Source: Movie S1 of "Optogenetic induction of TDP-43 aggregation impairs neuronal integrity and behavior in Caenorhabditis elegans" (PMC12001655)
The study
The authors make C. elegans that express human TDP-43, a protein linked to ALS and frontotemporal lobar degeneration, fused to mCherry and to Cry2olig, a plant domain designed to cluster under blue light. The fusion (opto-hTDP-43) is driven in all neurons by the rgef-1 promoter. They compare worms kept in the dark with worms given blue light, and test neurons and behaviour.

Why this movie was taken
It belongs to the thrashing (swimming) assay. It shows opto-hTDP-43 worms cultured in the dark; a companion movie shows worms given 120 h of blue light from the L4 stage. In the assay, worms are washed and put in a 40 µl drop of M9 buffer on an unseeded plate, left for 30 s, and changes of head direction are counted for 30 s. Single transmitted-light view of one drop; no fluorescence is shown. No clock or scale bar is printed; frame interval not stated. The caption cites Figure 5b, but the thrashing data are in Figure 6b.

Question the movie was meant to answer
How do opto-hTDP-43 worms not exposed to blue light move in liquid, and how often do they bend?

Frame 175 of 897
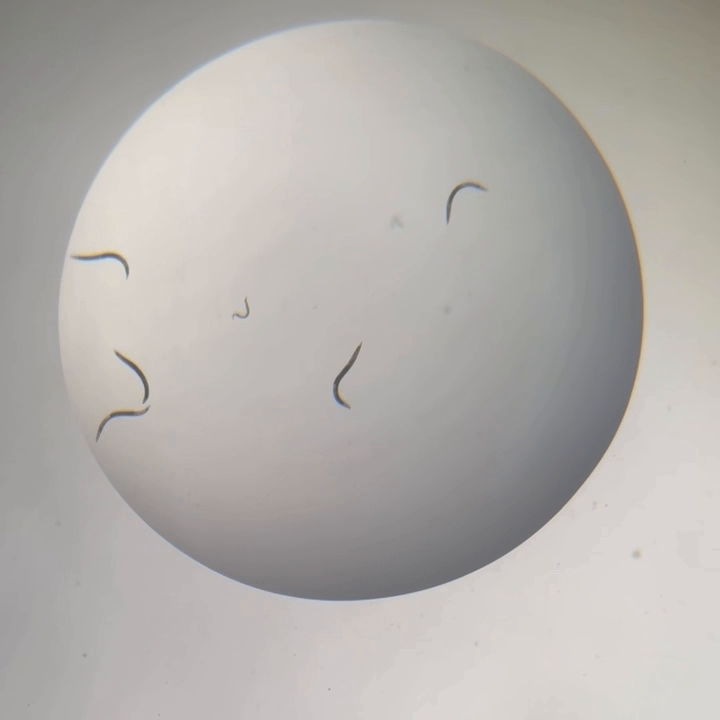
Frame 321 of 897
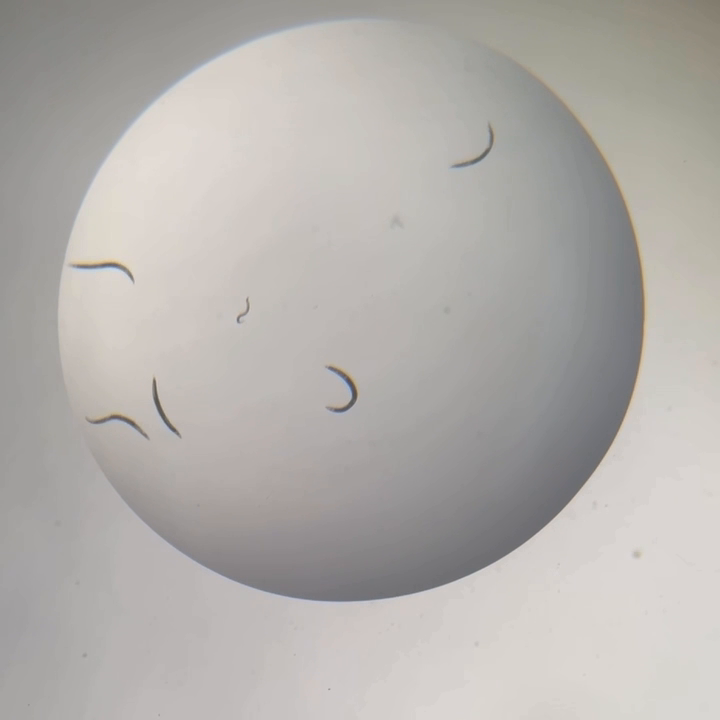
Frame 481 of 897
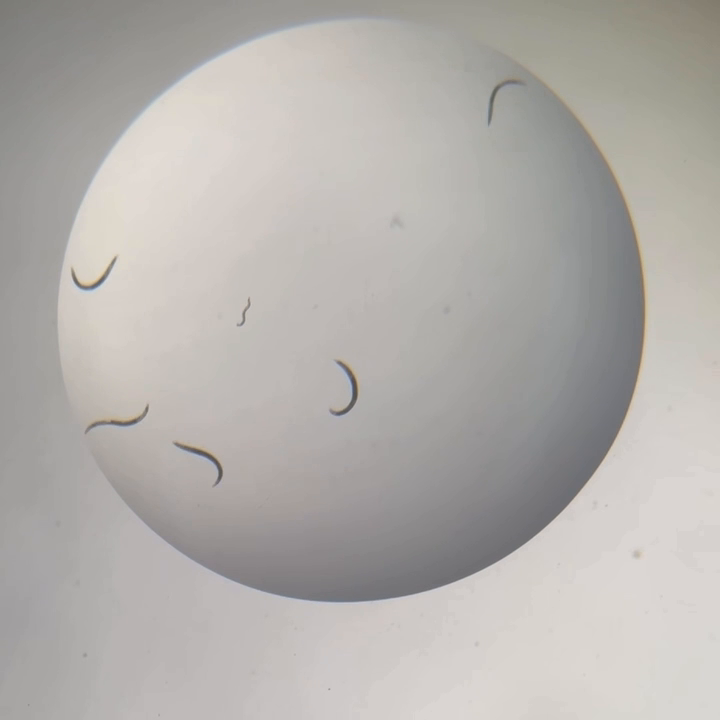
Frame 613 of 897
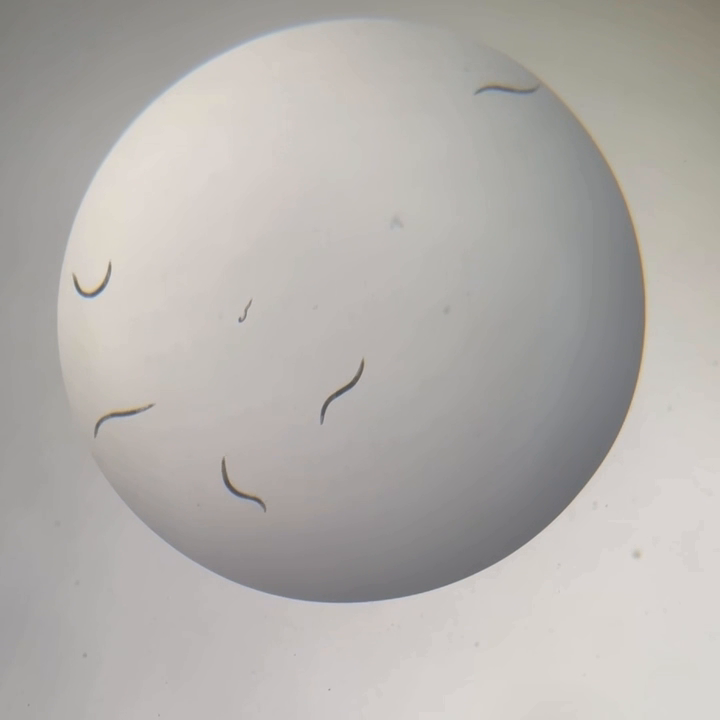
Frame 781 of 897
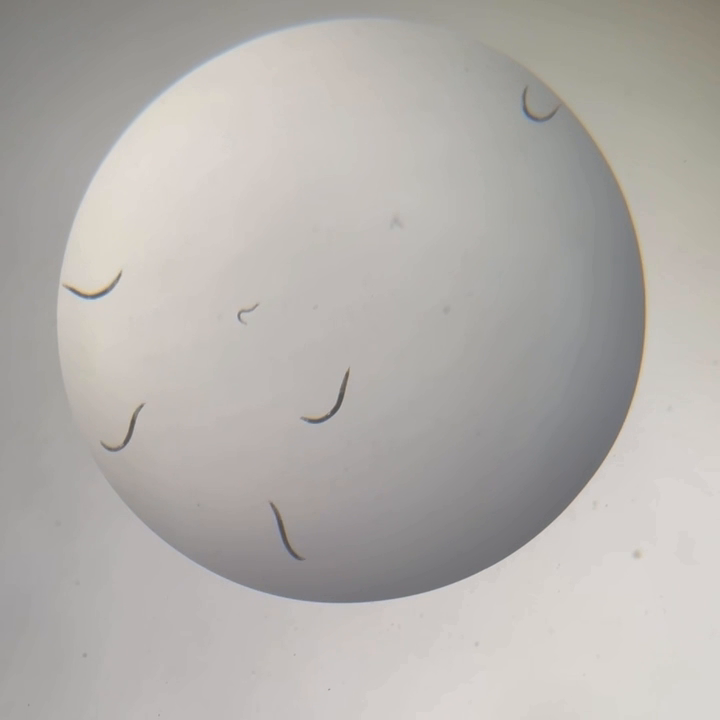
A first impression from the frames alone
Both slow edge worms keep one body tip at the drop's contact line while the rest of the body swings, so they swim almost tethered. In nearly every sampled frame from about 175, the outer tip of the upper worm sits at the margin whatever the bend phase, and only creeps along the margin. The lower worm's outer tip likewise stays near one place on the edge (clear at 436-613, 692 and 794). The notes mention edge hindrance but not a fixed point. Established mechanics: a pinned end changes load and stretch feedback along the body. Inference: their lower bend counts, missed counter-strokes and lack of travel could be partly mechanical, which weakens the summary's link between tempo and thrust and would bias a thrashing assay that uses small drops.

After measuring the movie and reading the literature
Worms at drop edge push in head-first
In one film, three worms pressed their heads toward the rim of a drop while the tail did more of the swinging, but the one worm filmed clearly before and after reaching the rim slowed its bending by only about 5 to 11 percent.

First, what could not be tested. No slow worm was filmed both at the rim and free in mid-drop, there is no wild-type drop movie, and one view gives no forces. The cause is therefore inferred, and the counts are small: 3 edge worms among 5 adults in Movie S1.

The first reader saw two slow worms apparently tethered to the rim of their drop and proposed that this lowers their bend counts. The observation holds in one of the two. The upper worm's outer tip stays by the rim, median 7.3 px away, and beyond 12 px in 10% of samples. But it slides with each bend. The lower worm's tip is beyond 12 px in 48% of samples and curls back into the drop. Neither is a fixed point.

In 3 of 3 edge worms, bending waves start at the rim end, so that tip is the head. The animals are swimming forward into the rim. Head motion is smaller than tail motion (ratios 0.37 and 0.48), against about 1.3 in two worms away from the edge.

The third edge worm is the test. The fastest swimmer reaches the rim near frame 500. Its head motion falls from 10.4 to 4.0 px and its tail motion rises from 8.4 to 13.0 px. Its bending slows a little: 6% by half-cycle (p=0.058), 11% by phase, 5% by head-direction reversals. Curvature is unchanged. Travel falls, then recovers as it moves along the rim. The upper worm did not slow on arrival, though its early part includes the folded posture. The lower worm bends at a similar rate with its head near the rim or a little off it. The slowest adult is in mid-drop.

Several results go against a simple story. All estimates for the fast worm show some slowing. A free worm sped up over the same period, so the edge cost may be understated. In Movie S2 only 1 of 4 large worms clearly repeats the pattern, and another edge worm lacks it. My own idea that hand counts miss strokes at the rim failed in the one worm tested.

The paper plots counts, not position, and its text does not discuss drop edges. Swimming along surfaces is already known as bordertaxis, read here in a later paper. What remains is a small mechanical detail, and edge contact is unlikely (about 0.8) to explain the slow worms in this movie.

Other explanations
1. Pinned tip (capillary adhesion) whose load slows the rhythm, the first reader's reading. For: low radial motion of 2 of 3 heads; small slowing in 1 worm. Against: 20-40 px excursions in the lower worm, phase-locked sliding in the upper, about 100 px of creep in the right-hand worm, rate nearly kept. Brief sticking is not excluded. About 10%.
2. Active edge preference (touch, oxygen or humidity). For: 3 heads stay near the rim. Against: forward swimming suffices. Not separable here. About 10% as main cause.
3. Weak worms cannot leave. For: 2 of 3 edge worms are slow. Against: the fastest worm also stays about 400 frames. About 10% as a contributor.
4. Optics or tracking. The rim may hide the last few pixels of a tip, so contact cannot be told from 5-7 px away, and the right-hand worm's measured length fell from 73 to 69 px at the rim, consistent with a lost tip. This could not by itself produce the tail's larger swing. About 5%.

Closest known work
Nearest opened: PMC8439010 (passages), C. elegans gravitaxis. It says swimming along surfaces (bordertaxis) can be explained by simple mechanics, citing Yuan, Raizen & Bau 2015. Same: worms stay at boundaries. Differs: along surfaces, not head-on at a drop rim. The 2015 papers were not opened; two guessed ids were not in the open collection.

PMC2729753 (passages): automated thrashing in wells; no edge effect in passages read.

PMC2430527 (passages): agar posts change swimming mode. Differs: no drop rim.

Left as new: only the measured shift of swing from head to tail at a drop rim with bend rate nearly kept, before/after in one worm. Ten searches found no open paper on it; coverage is limited.

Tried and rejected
Undercounting by head direction: rejected for the one before/after worm; reversals 11.43 to 10.86 per 100 frames, though swing shrank 25%. Link between head-edge distance and rate in the lower worm: not found (rho=0.21, p=0.21; p=0.29). 'Travel drops sharply at the rim' narrowed: right-hand worm about 20 px per 50 frames before, 3-11 px in the seven blocks' worth after it slowed, then about 20 again as it moved along the rim at the end. First segmentation timed out, redone. Standard tracking lost the right-hand worm at the rim (65% ok); a local background recovered all frames. No identical neighbouring kept frames; drop circle centre stable to about 0.4 px, though fitted radius grew 290.5 to 293.6 px. Tip width did not separate head from tail. Frame rate unstated, so rates are per frame.

